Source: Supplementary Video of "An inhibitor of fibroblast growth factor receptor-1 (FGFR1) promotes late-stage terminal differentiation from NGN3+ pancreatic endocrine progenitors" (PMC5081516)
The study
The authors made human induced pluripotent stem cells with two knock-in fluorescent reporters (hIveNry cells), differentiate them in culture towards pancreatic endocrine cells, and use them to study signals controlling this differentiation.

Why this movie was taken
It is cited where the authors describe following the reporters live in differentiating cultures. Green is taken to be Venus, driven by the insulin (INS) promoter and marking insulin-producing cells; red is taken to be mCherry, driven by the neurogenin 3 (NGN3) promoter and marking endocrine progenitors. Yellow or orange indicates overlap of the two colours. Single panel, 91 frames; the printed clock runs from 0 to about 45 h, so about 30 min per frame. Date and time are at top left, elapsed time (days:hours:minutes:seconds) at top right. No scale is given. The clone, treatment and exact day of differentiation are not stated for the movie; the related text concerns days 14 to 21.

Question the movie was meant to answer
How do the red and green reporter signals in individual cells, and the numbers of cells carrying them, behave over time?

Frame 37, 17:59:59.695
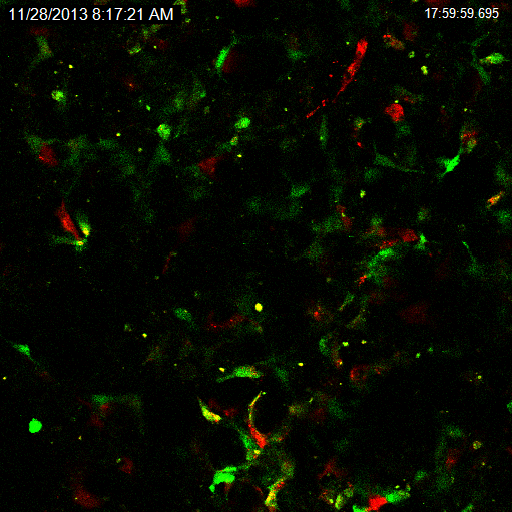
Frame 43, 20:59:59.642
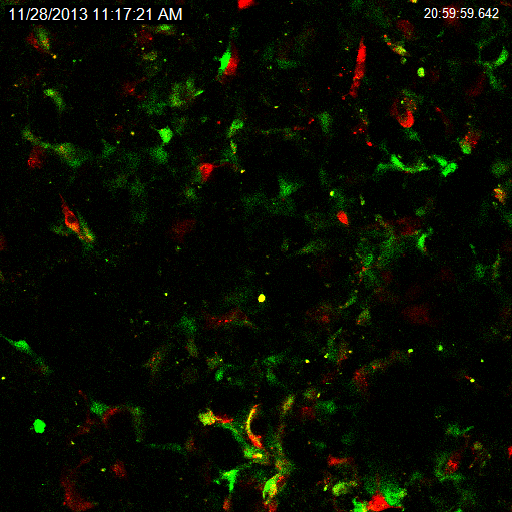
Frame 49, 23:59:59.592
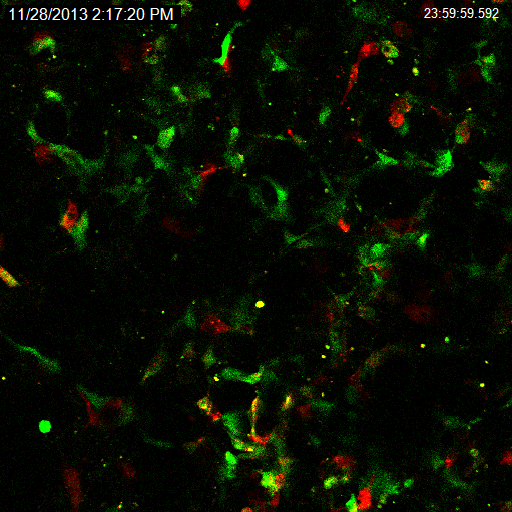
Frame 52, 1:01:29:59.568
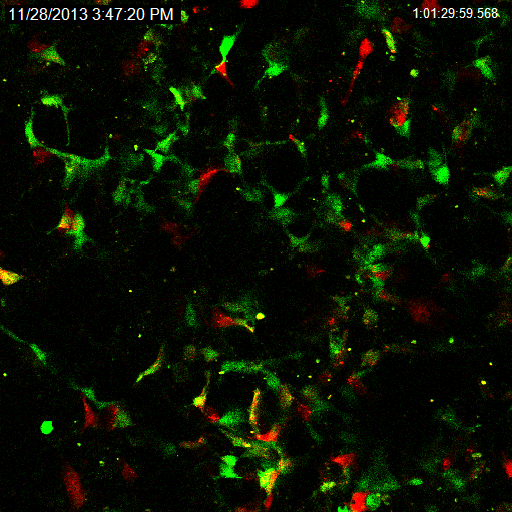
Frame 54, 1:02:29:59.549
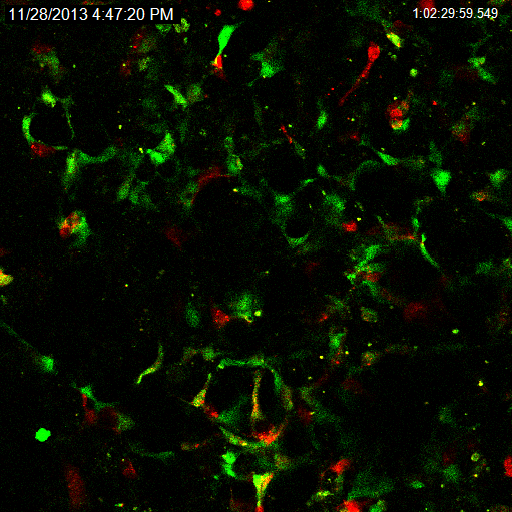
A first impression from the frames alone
MCherry fragments from a progenitor's tail may be caught by an insulin-reporter process. Seen: the top progenitor's lower process breaks into mCherry beads by about 18 to 21 h. The beads separate from the cell, and from about 20.5 h a faint Venus thread ends at them. A small, bright mCherry piece stays there for many hours and by 25.5 h touches Venus at the thread tip. Known: migrating cells can leave retraction fragments or migrasome-like vesicles that neighbours take up. Inference: an insulin-reporter cell may contact or acquire NGN3-reporter material it did not make. That would give false double-positive cells in a lineage-reporter culture. The notes describe the beads but not their persistence beside the Venus thread. A small separate mCherry cell moving in is the main alternative.

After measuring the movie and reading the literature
Progenitor piece lies beside insulin-reporter cell by chance
In one event in one movie, a red piece seems to break off a progenitor's tail, drifts onto a green insulin-reporter process no more often than chance would give, and moves away with no sign of being taken up.

First, what could not be tested: with one focal plane, no nuclear or membrane label and no second movie, severing, lack of a nucleus and uptake cannot be proven. One test came out against the finding: contact with Venus is not above chance.

The claim I keep rests on one event. In 1 of 1 progenitor followed, a fine beaded mCherry fibre hangs below the cell from 13.5 h; a bright rod appears at the end of a bead chain at 17.5-18.5 h, and the red-free gap grows to about 60 px. The rod, roughly 7-13% of the cell's red signal when in focus, is followed for about 12 h after separation without fading, and a second linker recovers it for frames 44-63. Later identity is uncertain.

It was not visibly caught. The Venus blob sat there in all 14 sampled frames from 13.5 to 26.5 h, before and after the rod arrived. The rod touched it from 20.5 h, best at 23.5-24 h (p=0.05 and 0.02 in single frames). Over frames 42-63, however, contact was 0.18 against 0.11 for displaced masks, p=0.26. Red in the Venus structure rose by 2-4 grey levels during contact and was back near the field level by frame 62. That rise counts slightly towards transfer, but blur from the adjacent piece explains it as well. So did the highest mean contact among 13 linked pieces, a comparison the local Venus density can explain.

My explanation is a shed piece of process in incidental contact, about 60%. The main rival, about 30%, is part of another cell passing through the plane; a second nearby piece looks like exactly that, the sharp part of a diffuse red body. Of 13 long-lived pieces only this one was traced to a parent, so I make no claim about how often progenitors shed. What moves the piece, possibly an unlabelled cell, is untested.

The paper cites the movie only for the rise in Venus cells; Figs 1, 2, 3, 5 and the top of 4 show nothing of this. Broken retraction fibres leaving material for neighbours are established (PMC9023195), as are fine protrusions of moving endocrine cells in zebrafish (PMC5818004). What is left as new is only the setting. A z-stack with nuclear and membrane dyes would decide between the shed piece and the hidden cell.

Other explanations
1. Tip or small body of another mCherry cell, mostly out of the plane: about 30%. For: single plane, defocus, unexplained movement, no fading, and the second piece that looks like this. Against: the bead chain to the progenitor in frames 36-38 and no attached body seen.
2. Carried or engulfed by an unlabelled cell (a sub-case of the best explanation, perhaps a third of it). For: many cells carry neither reporter (Fig. 4A), and the piece moves independently of the Venus thread. Untestable here.
3. Caught or taken up by the Venus cell: about 5%. For: close apposition in frames 48-49; the highest mean contact of 13 linked pieces (0.19 against 0.00-0.11); a temporary 2-4 grey-level red rise in the Venus structure, which could equally be blur from the red piece. Against: Venus was there first, contact not above chance at run level (p=0.26), red back near field level by frame 62, and a piece, probably the same, then lies clear of the thread.
4. Noise or display artefact: about 5%. Bright, red-only, consistent; drift mostly below 1 px in sampled frames after frame 2.

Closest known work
Nearest opened: PMC9023195 (passages), migrasome review: retraction fibres break behind migrating cells and leave vesicles that neighbours can take up. Same: beads and a piece left at a rear fibre. Differs: other cells, uptake demonstrated; here a rod, uptake not shown.
PMC5818004 (passages): live zebrafish endocrine cells make fine dynamic protrusions and contacts; no shed piece in the passages read.
PMC10765531 (passages): cytoplasmic ZsGreen passes from tumour to immune cells; transfer shown, other cells.
PMC7187381 (not opened, abstract): stromal mitochondria pass to human islet beta cells.
Left as new: only the setting, one probable shed piece in a human NGN3/INS reporter culture. Title/abstract searches of open papers found no such report.

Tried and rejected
Contact as evidence of capture: two of the best single frames gave p of 0.05 or less, but the run-level displaced-mask test did not (p=0.26). Red/green ratio rise (0.16 to 0.33): partly due to dimmer Venus; the matched-level check leaves a small temporary rise, not enough for transfer. Other pieces as repeats: the linker found 12, but starting distances to large red objects do not establish shedding, and the one inspected looks like part of a defocused body. Automatic tracking from frame 38 lost the piece. The progenitor measurement at frame 65 (109 px) was not used.

